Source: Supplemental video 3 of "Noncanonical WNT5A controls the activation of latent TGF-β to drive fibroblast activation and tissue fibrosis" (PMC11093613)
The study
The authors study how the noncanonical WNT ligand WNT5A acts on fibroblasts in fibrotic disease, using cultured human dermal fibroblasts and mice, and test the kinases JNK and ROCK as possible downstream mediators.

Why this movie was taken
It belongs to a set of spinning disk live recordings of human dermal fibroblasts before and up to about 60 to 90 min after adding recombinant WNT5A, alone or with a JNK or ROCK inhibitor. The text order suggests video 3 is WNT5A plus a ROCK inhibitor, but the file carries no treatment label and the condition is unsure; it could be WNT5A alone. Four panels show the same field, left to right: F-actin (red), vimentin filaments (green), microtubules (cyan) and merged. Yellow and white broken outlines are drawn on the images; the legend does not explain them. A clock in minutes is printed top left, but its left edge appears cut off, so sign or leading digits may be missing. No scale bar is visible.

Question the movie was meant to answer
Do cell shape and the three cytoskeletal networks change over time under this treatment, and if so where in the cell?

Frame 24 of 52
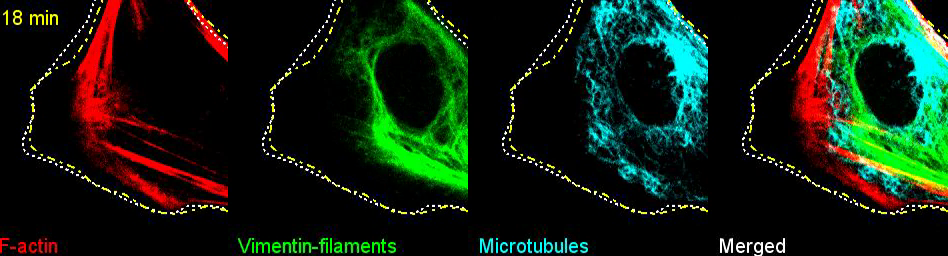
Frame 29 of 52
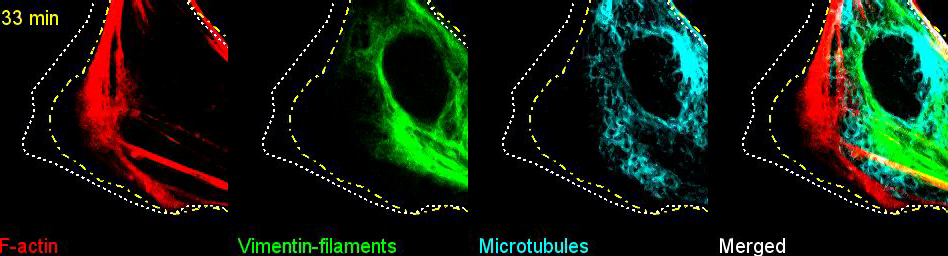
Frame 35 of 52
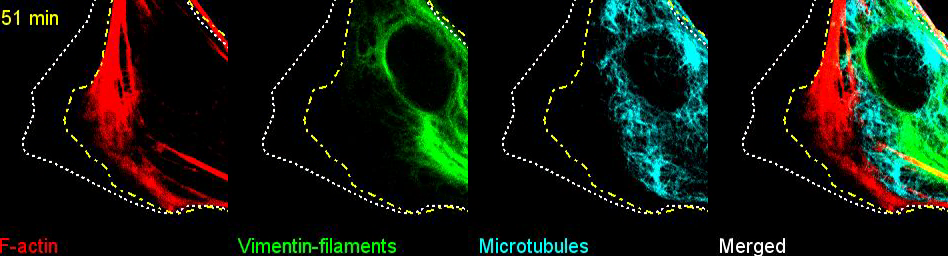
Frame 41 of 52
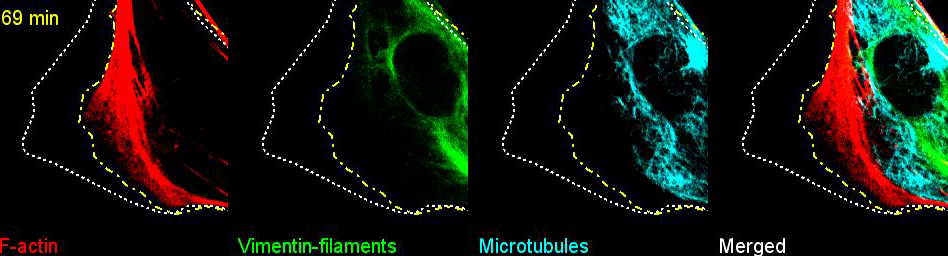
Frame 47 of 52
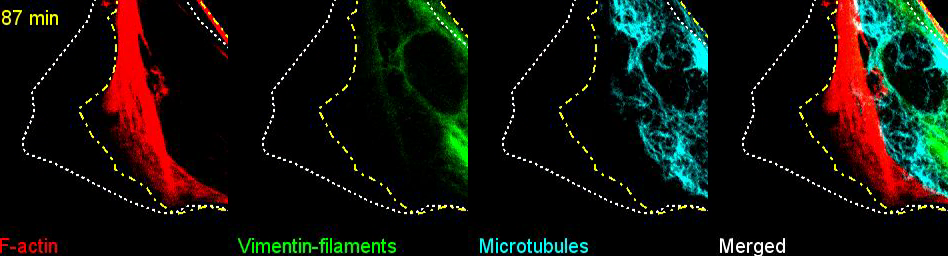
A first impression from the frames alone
Internal stress fibres are lost while a peripheral actin cable is built. Seen: the thick fibre below the nucleus loses its link to the corner, thins and is almost gone by about 69 min, while loose corner actin becomes one continuous arc from flank to lower anchor. Earlier notes found total labelled actin roughly steady. Known: in cultured fibroblasts, ROCK mainly supports central fibres and MLCK the peripheral ones. Inference: load or actin moves from the internal to the cortical population. Slow loss under continued edge retraction fits WNT5A-driven contraction at least as well as partial ROCK inhibition. The background does not describe this switch. A slow focus change away from the ventral surface could mimic the loss of internal fibres.

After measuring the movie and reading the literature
Inner actin fibre lets go as edge thickens
In one skin fibroblast given WNT5A, one thick inner actin fibre came loose from a retracting corner and pulled back out of view over about half an hour, while the actin along that corner thickened into one continuous arc.

This rests on one fibre in one cell, with no vehicle movie, z-stack or adhesion marker. Cause and mechanism are therefore untested.

The movie shows a corner of a dermal fibroblast drawing in over 100 min. A thick actin fibre below the nucleus meets that corner until 33 min; from 36 min it has a blunt free end, which travels inward about 22 um in half an hour while the nucleus shifts about 2 um. In six windows from corner to image edge the fibre disappears in strict order, narrowing rather than blurring. Meanwhile corner actin becomes a continuous arc, intermittent at first and steady from about 54-72 min.

The first reader's account needs narrowing. The fibre partly leaves the crop: the paper's wider image keeps one thin fibre further right. Two thinner fibres fade in place, and inward strands from the lower anchor appear at 57 min and again after 87 min, so internal fibres are not wholly abolished. The arc was taking shape before or as the fibre was released, and the display is clipped, so no transfer of actin or load is shown.

Focus is the serious rival. Appearance changes abruptly at stimulation, microtubules slowly appear over the nucleus, and actin on the opposite flank also dims. The ordered front argues against uniform defocus, but a loosened fibre tilting upward could contribute.

Fig 6A is the same cell, labelled before and after WNT5A with no inhibitor. Although text order makes video 3 the ROCK-inhibitor movie, this file is most probably WNT5A alone, so partial ROCK inhibition is unlikely. Videos 1 and 2 (0 of 2) show neither retraction nor fibre loss, but are probably inhibitor movies, so they are neither replicates nor controls.

The paper pictures the end states and plots regional actin, but describes only actin accumulation. Its other data oppose a general switch: WNT5A raises stress fibres, leaves more internal fibres at 6 and 12 h, and raises F- over G-actin about 2.7-fold, which suggests new filament rather than transfer.

Recoil of freed stress fibres and separate control of central and peripheral fibres are known; actin cables at concave edges are reported in an abstract. What is left is the timing of one mechanical release beside a thickening arc: an ordinary retraction event, well resolved, in one cell.

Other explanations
1. Focal-plane change or fibre tilting out of plane: about 15-20% as main cause, plausible contributor. For: microtubules appear over the nucleus from about frame 32 and the nuclear-patch signal rises (1-6 to 11-24); nuclear outline area falls about 5100 to 3000 px (partly because the nucleus reaches the crop edge); abrupt change of appearance between -3 and 0 min; opposite-flank actin dims. Against: ordered travelling front, narrowing not blurring; microtubule sharpness holds or rises (0.52 to 0.63); the pre-stimulation plane, also with microtubules over the nucleus, shows clear internal fibres. Vimentin sharpness also rises but is normalised to a falling mean, so it is weak. A tilting fibre could mimic a travelling tip and is not excluded without a z-stack.
2. Whole-cell translation: under 10% alone; tip outruns nucleus about tenfold.
3. Bleaching or display scaling: under 5%; arc stays saturated and loss is ordered in space.
4. Partial ROCK inhibition sparing peripheral fibres: about 10%; Fig 6A labels this cell WNT5A.
5. Spontaneous retraction unrelated to WNT5A: same mechanics, different cause; cannot be excluded with no vehicle movie.

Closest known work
Nearest opened: PMC4559901 (passages): laser-cut stress fibres retract viscoelastically; central fibres ROCK/myosin IIA-, peripheral MLCK/myosin IIB-controlled. Same: a freed fibre retracts; two populations. Differs: imposed cut, no WNT5A, no arc growth alongside.
PMC5694213 (opened, passages): FAK-null fibroblasts with many peripheral and few central fibres; restates the ROCK/MLCK split. Differs: genetic, not a live change under WNT5A.
PMC3718327 (opened, passages): review of stress-fibre types and trailing-edge retraction.
PMC7693753 (opened, passages): live stress-fibre disassembly under a ROCK inhibitor; opposite drug condition.
PMC10482382 (abstract only): actin cables at concave edges. PMC4714978 (abstract only): arcs fuse into contractile bundles.
Recalled, not found by two searches: WNT5A-induced WRAMP actin-myosin structures in melanoma.
Left as new: only the live timing of release of one fibre beside arc thickening, in one WNT5A-treated dermal fibroblast.

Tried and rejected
Interior/peripheral red ratio in all three movies failed its positive control: it rose in the main movie, probably because the mask counted the arc as interior; discarded, so videos 1 and 2 are judged by eye. Ridge-minimum arc score may pick up the fibre; loose use only. Nuclear-rim argmax jumped after frame 43; unused. Threshold-60 tips before frame 32 merge with the corner; unused. Arc inner-edge width was erratic (1-12 px, 23 px before stimulation) and decides nothing. Actin budget rejected: clipped display.

